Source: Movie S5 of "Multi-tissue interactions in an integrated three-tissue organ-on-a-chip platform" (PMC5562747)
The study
The authors build liver, heart and lung tissue models from human cells, link them by fluid flow, and test how they respond to drugs alone and in combination. Cardiac organoids are spheroids of about 1,000 cells, made from iPS-cell-derived cardiomyocytes with about 10% primary cardiac fibroblasts.

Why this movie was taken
It is one of a set of example videos of single cardiac organoids under different drug conditions. Here the supplement lists propranolol (a beta blocker) that has been through liver metabolism, plus epinephrine (a beta-receptor agonist). In the described protocol, 0.1 µM propranolol was incubated overnight (18 h) with the liver construct, the liver and cardiac modules were joined, and 0.5 µM epinephrine was added. The paper does not say explicitly that this clip used exactly these doses. Single panel, transmitted-light colour video with no fluorescent marker described; contraction is read from movement of the organoid. No clock or scale bar is visible in the frames supplied, and playback speed is not stated.

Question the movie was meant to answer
How does the cardiac organoid beat, in rate and regularity, under this drug condition?

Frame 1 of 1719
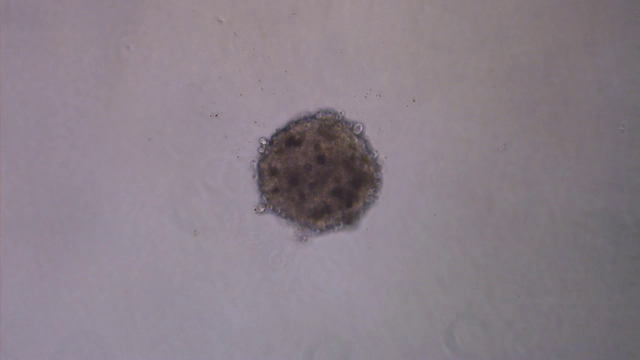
The organoid is a ball of roughly 1,000 human cells, mostly iPS-derived cardiomyocytes with about 10% cardiac fibroblasts. In such tissue, pacemaker-like myocytes depolarise spontaneously, gap junctions pass the action potential from cell to cell, and calcium entry triggers further release from internal stores, so the sarcomeres shorten together and the spheroid twitches as one. Epinephrine should speed this up: beta-receptors raise cAMP, which favours pacemaker current and, through PKA, calcium cycling. Propranolol competes for the same receptors, but hepatocytes clear it, largely through CYP enzymes. The beat rate therefore indirectly asks how much blockade survives the liver, although 4-hydroxypropranolol, one metabolite, also blocks beta-receptors.

Here the cells hold together as a compact, nearly round tissue with a continuous margin, which suggests that cell adhesion and fibroblast matrix are intact. A few rounded cells cling to the rim, probably poorly integrated or shed. The denser patches inside absorb or scatter more light and may be thicker cell clusters or dying cells; without a viability marker I can't tell. The surrounding medium holds no other tissue. A single frame cannot show whether the myocytes are contracted or relaxed, so rate and regularity must come from repeated movement of the margin and interior.

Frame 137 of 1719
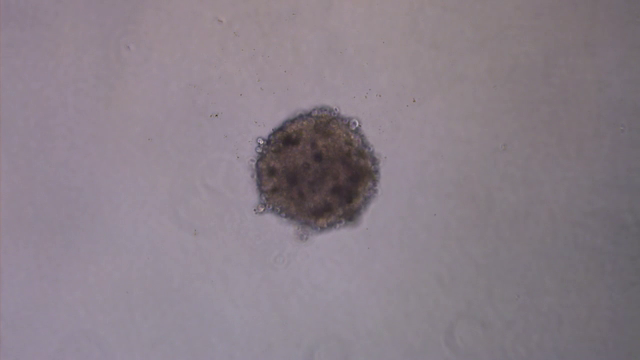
The organoid is beating. Its coupled myocytes contract three times here, starting near frames 4, 61 and 118, so about 57 frames apart. Each time the tissue reaches its new shape within three to six frames, then returns over about 15 more, as expected when calcium is released almost together throughout the ball and cleared more slowly. Specks in the medium stay put, so the tissue itself is moving.

The lower clusters swing toward the lower rim and right flank by about 2% of the diameter, while the upper right rim pushes outward. Oddly for a contracting ball, its outline grows by about 3% in area. The interior also transmits slightly more light, which would fit a spheroid that flattens along the viewing direction as it shortens, with volume conserved; tilt or a focus change could contribute.

Between beats the tissue does not quite regain its old place. By the end its lower clusters rest about 2% of a diameter nearer the upper rim, while the rounded cell on the lower flank barely moves, as if that side were lightly held. Without an untreated comparison, this rhythm says nothing yet about beta-blockade.

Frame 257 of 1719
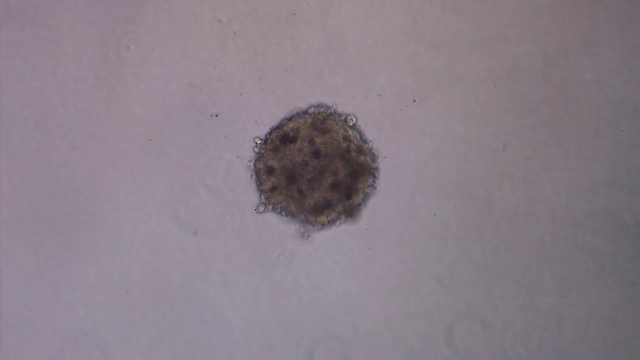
The organoid contracts twice more, starting near frames 175 and 232, so its pacemaker activity keeps the same 57-frame spacing. Each beat repeats the earlier pattern: the lower and upper clusters swing toward the right flank and lower rim by about 2% of the diameter, the right margin bulges, and the tissue returns within about 20 frames. It then rests for more than half of each cycle. Such repetition fits one action potential sweeping through gap-junction-coupled myocytes from the same starting region each time, although the site of onset can't be seen.

Meanwhile the tissue turns slowly by a few degrees. The upper right rim climbs while the rounded cell on the lower flank creeps only slightly inward. That rim advances mostly during or just after each beat and holds nearly still between them, so beat recoil against a weakly held flank is a likely cause, though flow could help.

The interior clusters look sharper late on, but so do specks in the medium, so this is probably focus, not tissue change. The drug effect remains undetermined.

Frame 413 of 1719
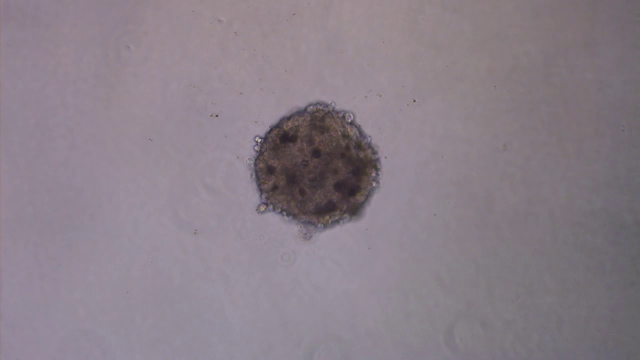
The organoid contracts three times, starting near frames 289, 346 and 406, and the last beat is still relaxing when the interval ends. The spacing stays at 57 to 60 frames, so the pacemaking myocytes hold a steady rhythm. The lower clusters move mostly toward the right flank, by about 2 to 2.5% of the diameter, while the upper right rim edges outward and the left flank barely moves.

Each contraction widens the tissue by about 1% and raises its outlined area by about 3%, then reverses. Turning alone would not widen a round tissue. Myocytes that shorten unevenly could bulge a weaker region, or the ball could flatten toward the dish as it shortens, since volume changes little during contraction. Specks in the medium stay put, so the camera did not move.

The slow turning continues between and during beats, leaving the resting tissue about 2% of a diameter nearer the upper rim than before. The rhythm is now well supported, but how much beta-blockade shapes it can't be told from one organoid.

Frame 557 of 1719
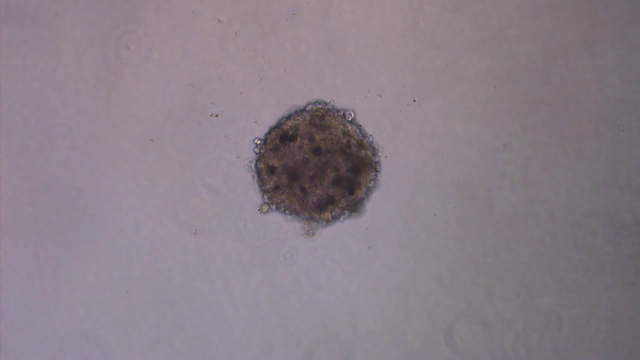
The organoid finishes relaxing from the beat already under way, then contracts twice more, near frames 463 and 520. The intervals are again about 57 frames. The lower clusters and central ring-like mark jump toward the right flank and lower rim within three to six frames, then drift back more slowly. The upper right rim moves the opposite way and the left-flank cells much less, so the tissue deforms rather than only turning.

This asymmetry identifies the phases. The quick displacement is probably contraction, as calcium floods the cytosol and cross-bridges form, and the slower return relaxation, as SERCA pumps calcium back into stores and the tissue recoils. The outline gains about 3% in area at each peak, so the viewed plane broadens when the myocytes shorten.

Meanwhile the rounded cell on the lower flank and the loose cells beneath creep inward without returning. Slow displacement therefore continues alongside beating, and that flank is not a firm pivot. The beats stay alike in size and timing, but this alone doesn't measure surviving beta-blockade.

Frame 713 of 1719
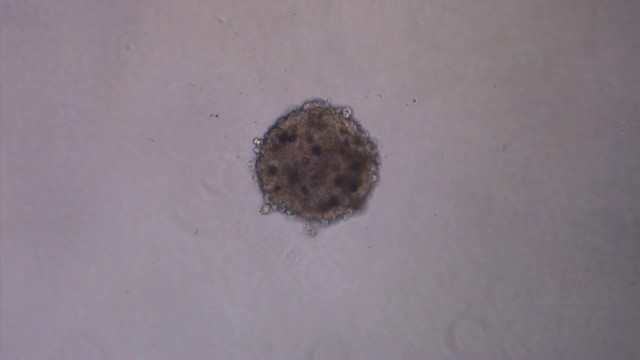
The organoid contracts three times, starting near frames 580, 637 and 697, at intervals of 57 to 60 frames. Every beat has nearly the same course: a rise in three to nine frames, a return over about 15, then more than half the cycle at rest. The tissue has almost finished relaxing from the third beat as the interval ends. Contractions this alike suggest that the same coupled myocytes are recruited each time, with no dropped or extra beats.

The lower clusters move chiefly toward the right flank, by about 2.5 to 3% of the diameter, while the upper right rim pushes outward and the left flank stays nearly still. The outlined area again grows by about 3%, so contraction still broadens the viewed tissue. Flattening along the viewing direction, a bulging weak side or tilt could explain it.

The slow turning continues but the resting tissue gains less ground with each beat than it did at first, as if it were settling into a new position. The loose cells beneath hardly change. The drug effect stays open.

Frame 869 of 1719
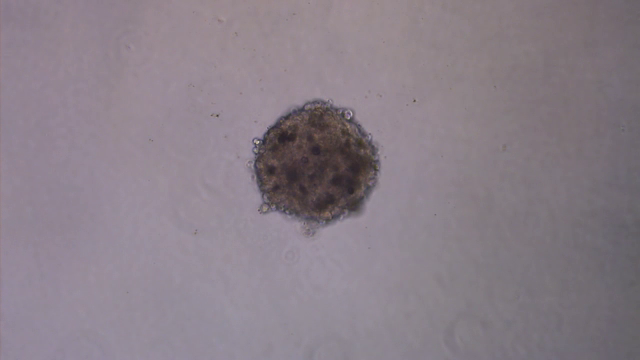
The organoid completes two more beats, starting near frames 757 and 814, after settling from the one before. They are again 57 to 60 frames apart and equal in size, so pacing remains regular, with neither a dropped nor a weak beat. The lower clusters swing toward the right flank by nearly 3% of the diameter, the upper right rim edges outward, and the left flank barely moves. The tissue then returns and is near rest at the end.

Slow rolling would not keep reversing along one path; coupled myocytes that shorten and relax together would. The same region moves each time, so contraction may be uneven or each twitch may tilt the spheroid, perhaps because fibroblast-rich or loosely held areas yield differently.

The resting position now stays nearly the same from beat to beat, after turning back slightly, even though contraction is as strong as before. Beat recoil alone therefore doesn't keep the tissue drifting; it may have reached a stable seat on the dish. Remaining beta-blockade can't be judged from this clip alone.

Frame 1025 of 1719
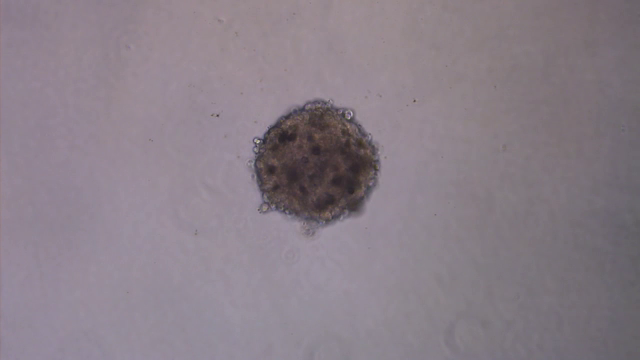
The organoid contracts three times, starting near frames 874, 934 and 994, now about 60 frames apart. That is slightly longer than the 57-frame spacing at the start of the clip, so the spontaneous rate is drifting down by about 4% while staying regular. Cooling on the microscope stage or fading adrenergic drive could do this, but both are guesses.

At each beat the lower clusters move by about 3% of the diameter, mainly toward the right flank, and the upper right rim and right margin bulge outward. The left flank and its attached cells barely move. Outlined area rises by about 3% and recovers within about 20 frames. Such similar excursions fit contraction spreading through coupled myocytes along the same mechanical path each time, with calcium reuptake and elastic matrix restoring the resting shape.

The bulge is odd for a contracting ball. The quick onset and slower return still favour contraction as the displaced state, with flattening or tilt broadening the view. The tissue ends almost where it started, so drift has nearly stopped while beating continues. Surviving beta-blockade can't be judged here.

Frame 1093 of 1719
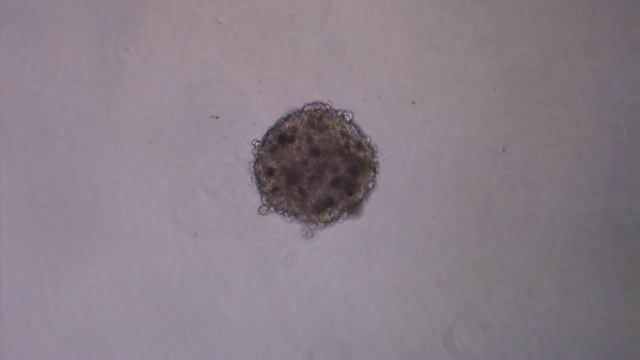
The organoid makes one beat here, starting near frame 1057, about 60 frames after the last, so the rhythm holds. Its lower clusters shift toward the right flank by about 3% of the diameter while the upper right rim edges outward, and the outline gains about 3% in area. The peak comes within three to six frames and the outline is back to its resting area by about 1075. Such a course fits force that rises quickly with calcium release, then falls as calcium is pumped back into stores and cross-bridges detach.

From about frame 1080 the tissue and the specks in the medium jump together by about 1% of the organoid's diameter, and the interior sharpens. The outline doesn't widen with these jumps, so they are field movement and refocusing, not extra beats.

The myocytes therefore still contract once per cycle, with relaxation complete well before the next beat is due. Surviving beta-blockade remains unresolved, because no comparison rate is visible here.

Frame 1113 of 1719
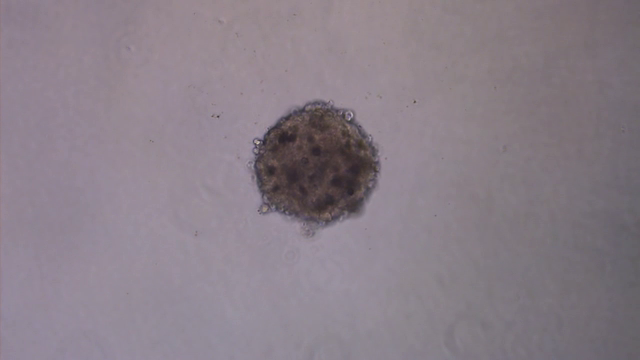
The organoid makes no beat over these roughly 20 frames. It is resting between contractions, probably with its myocytes relaxed and cytosolic calcium low until the next pacemaker depolarisation. The lower clusters do not swing toward the right flank and back, and the outline keeps its resting area to within about 1%, against the 3% rise of a beat. The small sideways shift of the interior is largely shared by specks in the medium, so it is field movement. The changing sharpness of the ring-like mark and dark clusters reflects refocusing rather than changed tissue.

This pause is expected rather than abnormal. The last contraction began near frame 1057, and at the established spacing of 57 to 63 frames the next is not due until about 1114 to 1120. The quiet tissue therefore supports a steady rhythm and shows that the handling that moved the field did not trigger an early beat. It says nothing about whether beta-blockade survived the liver.

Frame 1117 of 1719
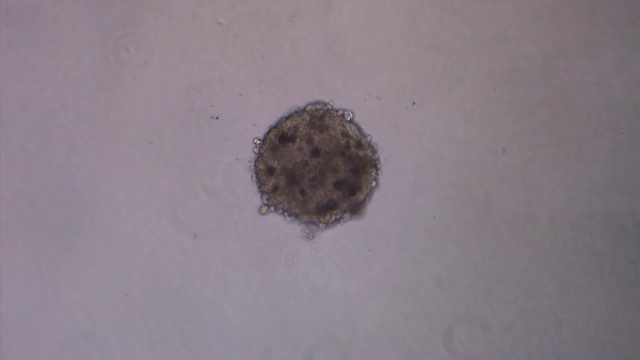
The organoid begins a new beat here, with its myocytes passing from rest into shortening within about three frames. Once the field movement shared by the specks is discounted, its lower clusters shift toward the right flank and lower rim by about 2% of the diameter, the upper right rim edges outward, and the outline grows by nearly 3% in area. This repeats the earlier pattern. The displacement is still present at the end, so relaxation has not been seen.

Such a quick onset fits an action potential crossing gap junctions and releasing calcium almost together throughout the ball. The outline again broadens, as expected if the tissue flattens, bulges unevenly or tilts when it contracts.

Onset comes about 57 to 60 frames after the last one, just when it was due. The field movement and refocusing of the previous few dozen frames therefore did not disturb the pacemaking myocytes visibly. Pacing has stayed regular throughout, but any surviving beta-blockade can't be judged from one organoid.

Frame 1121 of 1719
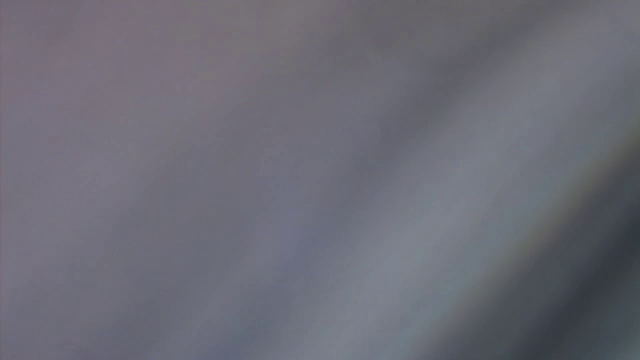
The organoid can no longer be observed, so this interval says nothing about its beating. Within about two frames the whole tissue, its attached cells and the specks in the medium give way to smooth, out-of-focus bands. Contraction moves this tissue only a few per cent of its diameter, and death or break-up would leave debris, so no cellular process explains such a change. The stage was probably moved toward a well or chamber edge, or the clip cuts to another view.

The relaxation that should have followed the last displacement is therefore unseen, and that beat remains incomplete. Its onset still counts: the widening and the timing matched earlier beats, whereas the handling movements just before it shifted tissue and specks together without widening the tissue. If an organoid reappears, it may be a different one, so its beat intervals shouldn't be joined to these. Surviving beta-blockade remains unresolved.

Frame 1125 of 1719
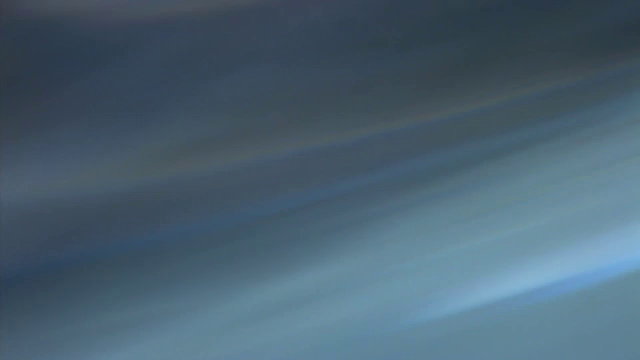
The organoid is still out of view, so its myocytes cannot be followed and this interval adds no beats, pauses or rate. Only smooth, defocused bands appear, with no cell margin, interior clusters or attached rim cells. The bands change completely from one sampled moment to the next, far more than a contraction of a few per cent could produce. This favours a stage or chamber still being moved over the simple cut to another view that I also allowed. The curved edge that appears briefly is probably part of the well or chamber, since it has no cellular texture.

The tissue has probably gone on cycling unseen, because pacemaker depolarisation does not depend on being observed, but handling can disturb flow, temperature or mechanical load, and any of these could alter rate in cardiac tissue. If the same organoid returns, its first beats should therefore be read cautiously. Surviving beta-blockade remains unresolved.

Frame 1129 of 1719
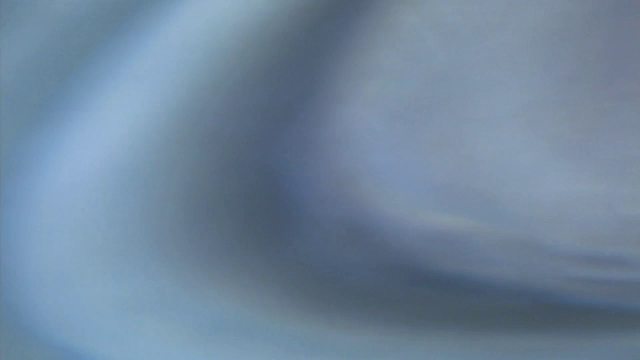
The organoid remains out of view, so this interval still tells us nothing about whether its myocytes are contracting or relaxing. The straight defocused bands give way to broad, smoothly curved ones with no cells, clusters or attached rim cells. The curve is probably a well or chamber wall, or a meniscus, and its broader return fits the stage movement already suspected. A badly defocused tissue margin can't be ruled out, but one would expect at least a dark, dense body beside it, and none is seen.

The break has now lasted at least eight frames. Earlier beats took about 20 frames to rise and relax and recurred every 57 to 63, so the tissue is probably still relaxing from the beat under way when it was lost, but this is a guess. Surviving beta-blockade remains unresolved.

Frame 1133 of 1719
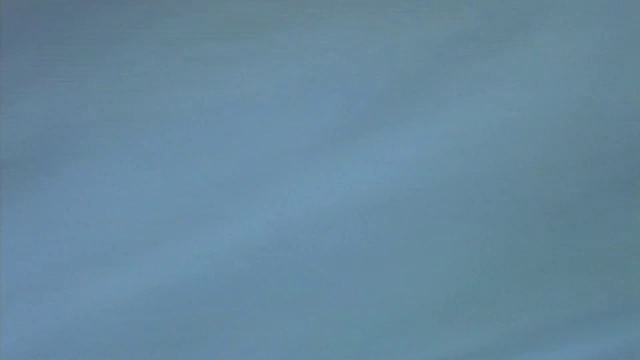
The organoid is still out of view, so its myocytes add no beat, pause or rate to the record. The broad curve disappears within about two frames and leaves almost featureless, faintly banded medium or chamber, with no dense body, rim cells or interior clusters. That offers no support for the curve having been a defocused tissue margin, though a passing organoid can't be excluded. The field then changes little to the end of the interval, so the movement may be slowing or simply crossing an empty area.

The break is now at least 12 frames long, well short of the regular 57 to 63 frames between beats. If pacing continued unchanged, the tissue would be in the last part of its relaxation, but that is extrapolation. Surviving beta-blockade remains unresolved.

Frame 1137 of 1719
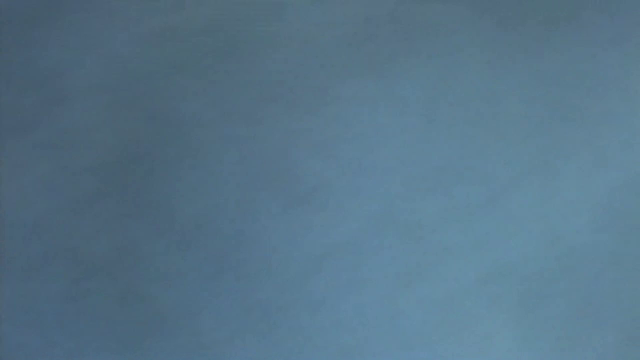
The organoid is still out of view, so its myocytes add no contraction, relaxation or pause to the record. Two smooth, opposing curved edges bound a darker band one frame into the interval and are gone three frames later, leaving only faint, defocused shading. With no cellular texture, rim cells or interior clusters, they are probably well or chamber walls, or a meniscus, rather than tissue margins. My suggestion that the movement might be slowing now looks wrong, because the field is still changing almost completely from frame to frame.

The unseen gap is now at least 16 frames. Every earlier beat had largely reversed within about 20 frames of its onset, so the contraction cut off at the start of the gap has probably relaxed by now, if handling has not altered it. Surviving beta-blockade remains unresolved.

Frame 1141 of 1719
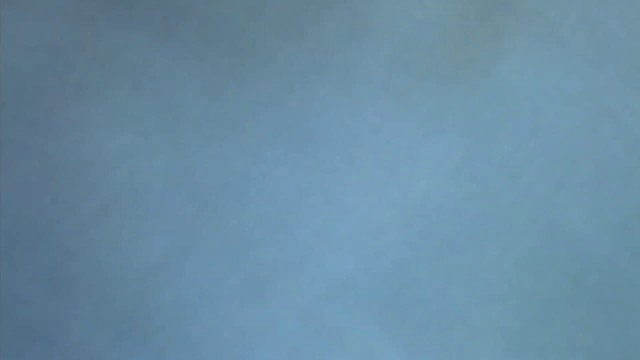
The organoid is still out of view, so its myocytes add no contraction, relaxation or pause to the record. Only smooth, defocused shading remains, without a dense body, rim cells or interior clusters, and it brightens broadly within about three frames. That is probably the light path or chamber position changing. It can't be read as relaxation, because a relaxing organoid would show a returning margin rather than an even change across the field.

The unseen gap is now at least 20 frames. If the earlier spacing of 57 to 63 frames still held, the tissue would probably be in diastole, with calcium back in its stores and the next pacemaker depolarisation yet to come, but handling could have altered that timing. Surviving beta-blockade remains unresolved.

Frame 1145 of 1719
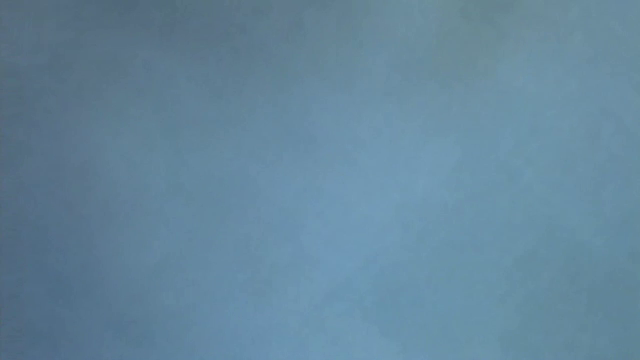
The organoid is still out of view, so its myocytes add no contraction, relaxation or pause to the record. Only the same smooth, defocused shading remains, dimming slightly, with no dense body, rim cells or interior clusters. A beating organoid would move a margin out and back, so this even drift says nothing about contraction.

The field no longer changes almost completely from frame to frame, as it did shortly before. The stage may have slowed, or the view may be so far out of focus that movement leaves no trace.

The unseen gap is now at least 24 frames, still under half the shortest earlier spacing of 57, so a missed beat is not required, though handling could have provoked one through stretch or altered flow. Surviving beta-blockade remains unresolved.

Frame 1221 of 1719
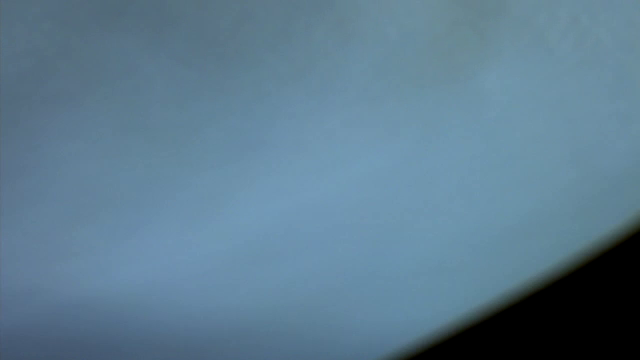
The organoid is still out of view, so its myocytes add no contraction, relaxation or pause to the record. The defocused shading holds almost unchanged for most of the interval, with no pulse that could be read as a margin moving out and back. By the end an opaque, smooth, curved edge has entered beside it. It is far too dark and even for a ball of about 1,000 cells, which would transmit some light and show a textured rim, so it is probably a chamber wall, holder or aperture. Handling has evidently resumed after a still period.

The unseen gap is now at least 100 frames, longer than the 57 to 63 frames between earlier beats. If pacing continued, at least one beat has passed unrecorded. The regular rhythm seen before the gap can't be assumed to have carried across it, and surviving beta-blockade remains unresolved.

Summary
The organoid is a ball of about 1,000 human cells in which iPS-derived cardiomyocytes, coupled by gap junctions, should depolarise, release calcium and shorten together, then relax as calcium is pumped back into stores. Epinephrine should speed this through beta-receptors, while any propranolol or active metabolite surviving the liver should oppose it.

The tissue beats from the start. Twenty contractions begin between about frames 4 and 1117, each rising in three to nine frames and largely over within about 20. At each, the lower clusters swing 2–3% of the diameter, mainly toward the right flank, the right and upper right margin pushes outward, and the outlined area grows by about 3%. Until about frame 700 the resting tissue also turns a few degrees and shifts by several per cent of its diameter, then settles. Most rim cells stay attached. Movements at 1080–1111 shared with specks in the medium are handling. By about 1120 the organoid has left view; it doesn't return, and the clip ends with black, then blank, frames.

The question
The organoid beats once per 57–63 frames, averaging 58.5, with no dropped or extra beat among the 20. Spacing lengthens from about 57 to 60 frames, a slowing of about 4%. The clip carries no clock. A companion study of cardiac organoids counts 300 frames as 10 s and reports 23 beats in a 33-s epinephrine clip (PMC5618030). This paper's epinephrine movie shows 23 beats in 999 frames, so 30 frames per second is likely there. At that rate this organoid beats about 31 times a minute.

In the paper's other movies the average spacing is about 43 frames with epinephrine alone, 81–82 with propranolol plus epinephrine, and 75 at baseline, though that clip's format differs and its frame rate is less certain. The metabolised condition lies between epinephrine alone and unmetabolised propranolol plus epinephrine. That fits partial loss of blockade in the liver, but there is one organoid per condition and no before-and-after reading, so it doesn't prove it.

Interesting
First, contraction broadens the organoid in view instead of narrowing it, and the interior transmits about 3% more light at each peak while the medium does not. Flattening along the viewing direction is my guess; uneven stiffness, tilt or focus could contribute. The epinephrine and propranolol-plus-epinephrine organoids also broaden, by about 2% and 1%. The pattern is certain, the cause is not. Side-view or light-sheet imaging at full frame rate, with troponin and vimentin staining, would test it.

Second, up to about frame 500 the upper right rim advances almost entirely during or just after beats and hardly at all between them, while the lower clusters also creep at rest. Beat recoil against a weakly held flank is likely but unproven, and the drift stops although beating continues. Blocking contraction with blebbistatin, stopping flow and using a non-adhesive surface would separate these.

Third, the beat slows by a few per cent here and in the baseline, epinephrine and propranolol-plus-epinephrine movies alike. A cause they share, such as cooling outside the incubator, is a guess. Recording at controlled temperature, with the same organoid before and after each drug, would show whether it matters and how much blockade survives.

